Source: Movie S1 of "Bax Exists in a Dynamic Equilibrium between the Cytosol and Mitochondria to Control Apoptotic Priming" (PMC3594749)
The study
The authors use live spinning-disk confocal imaging, with photobleaching and photoactivation, to examine where Bax is in living cells and whether survival signals from cell adhesion affect this.

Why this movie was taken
It is a fluorescence loss in photobleaching (FLIP) experiment on adherent, nonapoptotic mouse mammary epithelial cells (FSK-7). Grey signal is GFP fused to Bax. Four separate fields, left to right: GFP-Bax; GFP-BaxS184V, a tail-anchor mutant known to localise constitutively to mitochondria; GFP-BaxS184V in cells fixed with 4% formaldehyde, a control for bleaching by imaging itself; GFP-Bax with ABT-737 (5 µM), an inhibitor of Bcl-2 and Bcl-XL. In the target cell, two regions overlapping cytosol and nucleus were bleached at 488 nm to remove mobile cytosolic GFP; neighbouring cells may also be visible. Images were taken every 30 s for about 10 min after bleaching. The first frame appears to precede the bleach, but this is not stated. No clock or scale bar is visible.

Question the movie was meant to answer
After the bleach, what happens over time to the GFP signal on mitochondria outside the bleached regions, and does it differ between the four conditions?

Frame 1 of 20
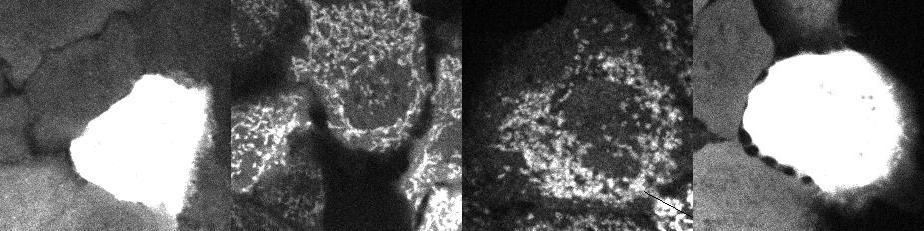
Bax is a proapoptotic Bcl-2 protein that, once activated, oligomerises in the outer mitochondrial membrane and permeabilises it. In healthy cells it is known from other work to be mostly cytosolic, with its C-terminal tail anchor tucked into a groove. Some molecules also sit on mitochondria, and Bcl-XL is thought to help return them to the cytosol. These adherent epithelial cells should be receiving survival signals, so the experiment asks whether their mitochondrial Bax is resident or in constant exchange. Bleaching the mobile pool should make mitochondrial GFP fade if bound Bax leaves and is replaced by bleached molecules.

The cells appear to be in their unbleached state. GFP-Bax fills the wild-type and ABT-737 target cells so brightly that the detector saturates, hiding any mitochondrial fraction; their dimmer neighbours show diffuse protein without an obvious mitochondrial network, so inhibiting Bcl-2/Bcl-XL has not visibly driven Bax into clusters there. GFP-BaxS184V instead decorates a dense network of mitochondrial threads around a dimmer nucleus, as expected for a tail that favours membrane insertion. In the fixed cell, the mutant marks shorter, more punctate mitochondria, where crosslinking should prevent exchange. No target cell shows the shrinkage or blebbing of apoptosis.

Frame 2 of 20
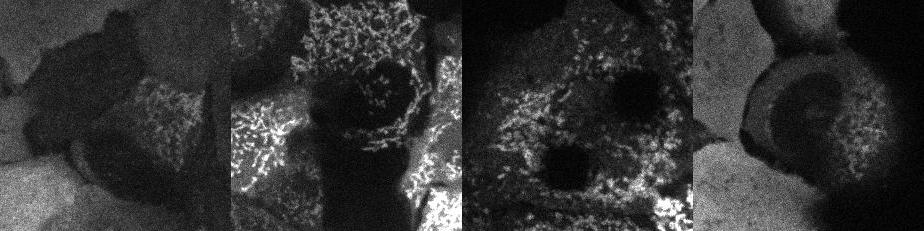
The bleach has removed most of the mobile Bax and exposed the pool held on mitochondria. In the wild-type GFP-Bax cell, the saturating diffuse signal has collapsed, including well away from the mitochondria, leaving a dim network on one side. Most of this Bax was therefore freely diffusing, with a smaller fraction bound to mitochondria even in an adherent, nonapoptotic cell. The ABT-737 cell shows the same split, with a dark nucleus, faint residual haze and a patch of labelled mitochondria.

The live GFP-BaxS184V cell loses its diffuse haze, nucleus included, and the mitochondria in the bleached area, but threads outside keep nearly all their contrast, so this mutant also had a mobile fraction. In the fixed cell, where crosslinking should hold molecules in place, the loss centres on two dark squares and fades outward. Signal between them is halved and nearby mitochondria lose about a fifth, so stray bleaching light probably reaches beyond the targets, and part of the immediate drop elsewhere could be direct bleaching.

At least two neighbours of the wild-type cell also darkened by about half throughout, probably because the bleach overlapped them. This is the starting point for exchange; whether the mitochondrial Bax leaves is still untested.

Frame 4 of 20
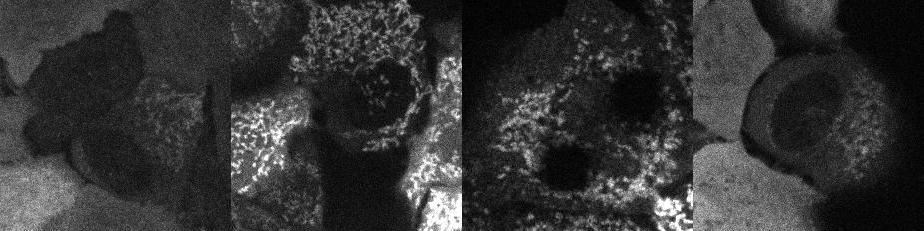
Wild-type Bax is leaving the mitochondria within about a minute of the bleach. The patch outside the bleached area in the GFP-Bax cell loses about a quarter of its contrast, its threads sinking toward the surrounding haze, while the unbleached neighbours hold their signal. Imaging alone therefore does not explain the loss. Bound fluorescent Bax is probably detaching and diluting into a cytosol dominated by bleached molecules, which can rebind unseen.

Free Bax meanwhile mixes through the cell. In the ABT-737 cell, the bleached cytoplasm beside the nucleus doubles in brightness and almost matches the rest of the cytosol, while the nucleus brightens only slightly, so entry through the nuclear envelope seems slower than diffusion in the cytosol. Its mitochondrial patch dims too, but less clearly, so it is too early to say whether blocking Bcl-2/Bcl-XL slows release.

GFP-BaxS184V stays on its network with only slight dimming, consistent with the mutated tail holding it longer in the membrane, and a faint haze returns to its bleached cytoplasm, showing that some labelled mutant is mobile. Fixed mitochondria stay put and keep their label, and the bleached squares do not refill.

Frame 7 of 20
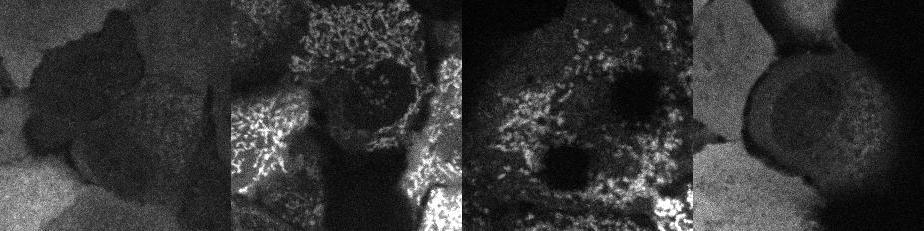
Wild-type Bax has now lost more than half of its labelled mitochondrial pool. Over these 90 seconds the threads in the GFP-Bax cell sink steadily until only a faint grain stands above the cytosol. Neighbouring cells and the fixed mitochondria hold their signal, so repeated imaging cannot account for the loss. The bound pool therefore turns over with a half-time of about two minutes. How the membrane lets it go is not shown; in isolated mitochondria, even membrane-integral Bax can shuttle out (PMC5020405).

With ABT-737, the mitochondrial patch fades clearly too, so release continues with the drug present. The two patches began with nearly equal contrast, and this one keeps about half of it against slightly over two fifths in the untreated cell. That is at most a small lag, and with one cell each it could be ordinary variation. In both cells the nucleus gains on the cytoplasm, probably as remaining fluorescent Bax enters across the nuclear envelope.

GFP-BaxS184V still outlines a crisp network, although it has lost about a fifth of its contrast, while its neighbours have lost none. The mutant is therefore probably dissociating as well, but slowly.

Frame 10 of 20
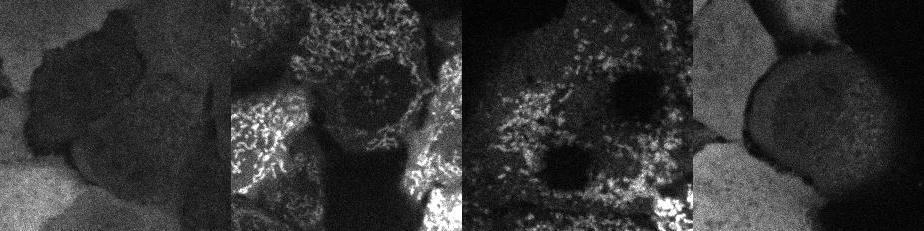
Wild-type Bax has nearly finished exchanging off the mitochondria. In the GFP-Bax cell, the last grain sinks into an even haze over these 90 seconds, and the once-dark nucleus now matches the cytoplasm, as expected once bleached molecules have replaced nearly all the bound fluorescent ones and the remaining label has spread through both compartments. The mitochondria may well still carry Bax, now invisible.

The ABT-737 cell follows the same course with a slight lag. Its patch flattens to a weak mottling and its nucleus approaches the cytoplasm. If the drug is engaging its targets here, active Bcl-2/Bcl-XL is not strictly required for Bax to leave, although slightly slower release with the drug remains possible.

GFP-BaxS184V keeps a clear network, but its threads are now duller while neighbouring cells expressing the mutant keep both brightness and contrast, so neither imaging nor focus explains the change. The haze in its bleached cytoplasm and nucleus has risen meanwhile. This suggests that the mutant also dissociates, only much more slowly. In the fixed cell, the mitochondria and bleached squares are essentially unchanged.

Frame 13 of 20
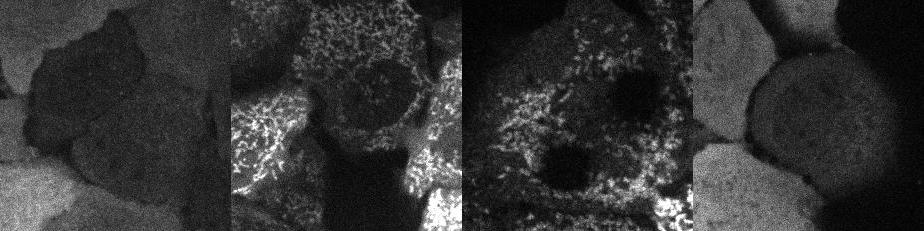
Exchange of wild-type Bax between mitochondria and cytosol is now close to complete with or without the drug. The GFP-Bax cell has levelled off at an even haze and changes little over these 90 seconds, as expected when the remaining fluorescent molecules are spread evenly between the bound and free pools.

The ABT-737 cell catches up: its last mottling sinks almost into the cytoplasm, while its neighbours keep their signal. Blocking Bcl-2/Bcl-XL therefore does not trap a large stable Bax pool on these mitochondria, although a modest delay is still possible. Bax may leave by itself, or through partners the drug does not hit, such as Mcl-1.

GFP-BaxS184V still outlines the network, only slightly duller, so most of it stays bound for many minutes. Mitochondria in its bright live neighbour keep bending and regrouping, so some local flicker is organelle movement rather than Bax release. Fixed mitochondria neither move nor noticeably fade.

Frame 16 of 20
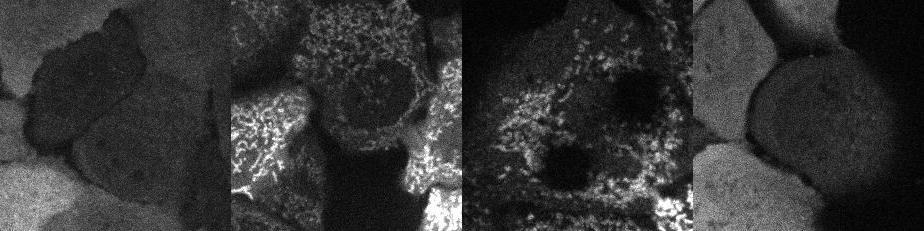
Wild-type Bax has reached a plateau. The GFP-Bax cell stays at the same even haze over these 90 seconds, and the ABT-737 cell has nearly joined it, with its last mottling close to the noise and its nucleus and cytoplasm almost matched. In neither cell do mitochondria retain an obvious bright pool, so little Bax is stably locked in the membrane, although a small resident fraction could be lost in the noise. The drug-treated neighbours also stay diffuse, so inhibiting Bcl-2/Bcl-XL has still not caused visible Bax clustering.

GFP-BaxS184V still outlines its network about seven minutes after the bleach, with at most slight further dimming, consistent with slow dissociation. In its bright neighbour, one mitochondrial thread opens into a fork while others regroup. These mitochondria remain elongated and motile, with no wholesale fragmentation despite their heavy Bax load. Fixed mitochondria are unchanged, and the bleached squares remain dark.

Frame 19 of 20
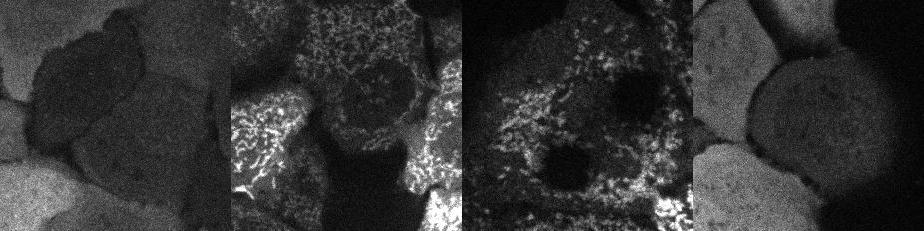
Wild-type Bax stays at its plateau. Over these 90 seconds the GFP-Bax cell remains evenly dim, and in the ABT-737 cell no mitochondrial patch stands clear of the noise and the nucleus is barely distinct. The little fluorescent Bax left is probably equilibrated between compartments, with bleached molecules still cycling on and off unseen. Neither cell brightens, so newly made GFP-Bax contributes little on this timescale. The drug-treated cell also stays sharply darker than its touching neighbours, which fits exchange confined within each cell, since GFP-Bax should be too large for gap junctions.

GFP-BaxS184V still marks a resolvable network more than eight minutes after the bleach, slightly duller again, so its release remains far slower than wild type. In the bleached area beside its nucleus, faint labelled mitochondria now stand out from the haze, about twice as distinct as just after the bleach. Released mutant is probably reinserting there, though mitochondria moving in or fusing could contribute. Mitochondria in its bright neighbour keep rearranging, whereas those in the fixed cell hold position and label. All three live fields still look nonapoptotic, so the wild-type turnover seen earlier occurred without visible commitment to death.

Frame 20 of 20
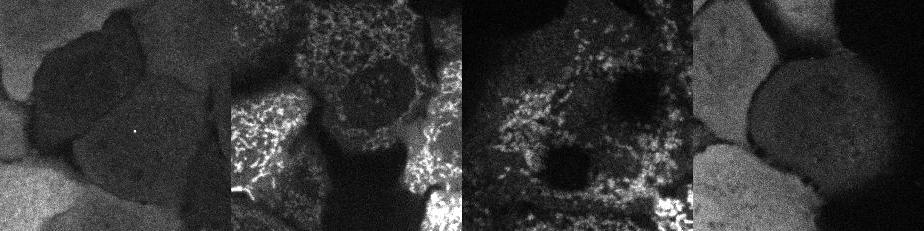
Nothing new happens in this last 30 seconds, so wild-type Bax ends at the plateau it reached minutes ago. The GFP-Bax and ABT-737 target cells stay evenly dim, with no mitochondrial pattern above the noise, while their brighter neighbours keep their label. The mitochondrial Bax exposed by the bleach has therefore almost all exchanged with the cytosol, with or without ABT-737. Half of the contrast went in about 2 minutes without the drug and about 2.5 with it, too close to call a difference from one cell each.

GFP-BaxS184V still coats its network about nine minutes after the bleach, with roughly half of its starting contrast. Focus has softened very slightly, but the neighbours expressing the mutant keep their full contrast, so the loss mostly reflects slow release. Total signal in all three live target cells has not fallen since the bleach, so the label left the mitochondria by redistributing rather than by being destroyed. Fixed mitochondria keep their label.

Overall, healthy cells appear to hold Bax on mitochondria by a dynamic balance of binding and release, and the tail anchor strongly influences how long it stays. The movie does not identify what drives release.

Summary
Bax in these healthy cells divides between a large mobile pool and a smaller mitochondrial pool, and the two exchange. Before the bleach (frame 1), diffuse GFP-Bax saturates the wild-type and drug-treated target cells. Removing it exposes labelled mitochondria (frame 2). Wild-type Bax then leaves them: its mitochondrial contrast falls by a quarter in 1 min and by more than half in 2.5 min, nears the haze by 4 min, then stays level to about 9 min. The ABT-737 cell follows with at most a small lag, losing its last mottling by about 5.5–7 min. GFP-BaxS184V dims steadily to about half its starting contrast and still marks a network at 9 min. Total signal in the live target cells does not fall after the bleach, while bleached cytoplasm and nuclei refill, so the label is redistributing. Fixed mitochondria keep their label after the initial bleach, and the bleached squares stay dark. Bleached Bax probably replaces fluorescent Bax unseen, so mitochondria need not lose total Bax. Tail-membrane engagement probably helps set residence time. No cell visibly enters apoptosis.

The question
Mitochondrial GFP-Bax outside the bleach falls to near the cytosolic level within about 4 min (half-time about 2 min; frames 2–10). With ABT-737 it also disappears, with a half-time of about 2.5 min (frames 2–16). GFP-BaxS184V declines slowly, reaching about half only by the end (frames 2–20), while the fixed mutant changes little. Unbleached neighbours and the fixed cell keep their signal, so imaging and focus cannot explain the losses in the live cells. The movie clearly answers that wild-type Bax exchanges and that the mutant is slower. The drug does not block release; the two patches start with nearly equal contrast, but one cell per condition leaves the small lag uncertain. Nothing here reports whether the drug engaged its targets, and the movie does not identify what drives release.

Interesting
1. GFP-BaxS184V faintly reappears on mitochondria around the nucleus, where they were dark after the bleach, roughly doubling in contrast while the protected network halves (frames 2–3 against 18–20). Haze in the bleached cytoplasm and nucleus rises too, so molecules are probably transferring through the cytosol, although mitochondria may also be moving in or fusing. I am fairly sure of the change; focus does not explain it. Photoactivate one mitochondrial patch beside a matrix marker, with and without fusion proteins.

2. In both the wild-type and ABT-737 cells, bleached nuclei brighten over several minutes, whereas the bleached cytoplasm of the drug-treated cell refills within a minute (frames 2–13). The same nuclear lag appears in cells of another FLIP movie from this study. GFP-Bax may cross the nuclear envelope slowly, which would make part of the cytosolic change nuclear exchange. I am sure of the change, less of the cause. Bleach the nucleus alone and compare with GFP of similar size.

3. Mitochondria loaded with GFP-BaxS184V stay elongated and motile in a bright neighbour. Membrane-bound Bax may be tolerated while inactive, or the tag or mutant may be less active. I am sure of the shape, unsure of the reason. Stain for active-conformation Bax and cytochrome c, then detach the cells.

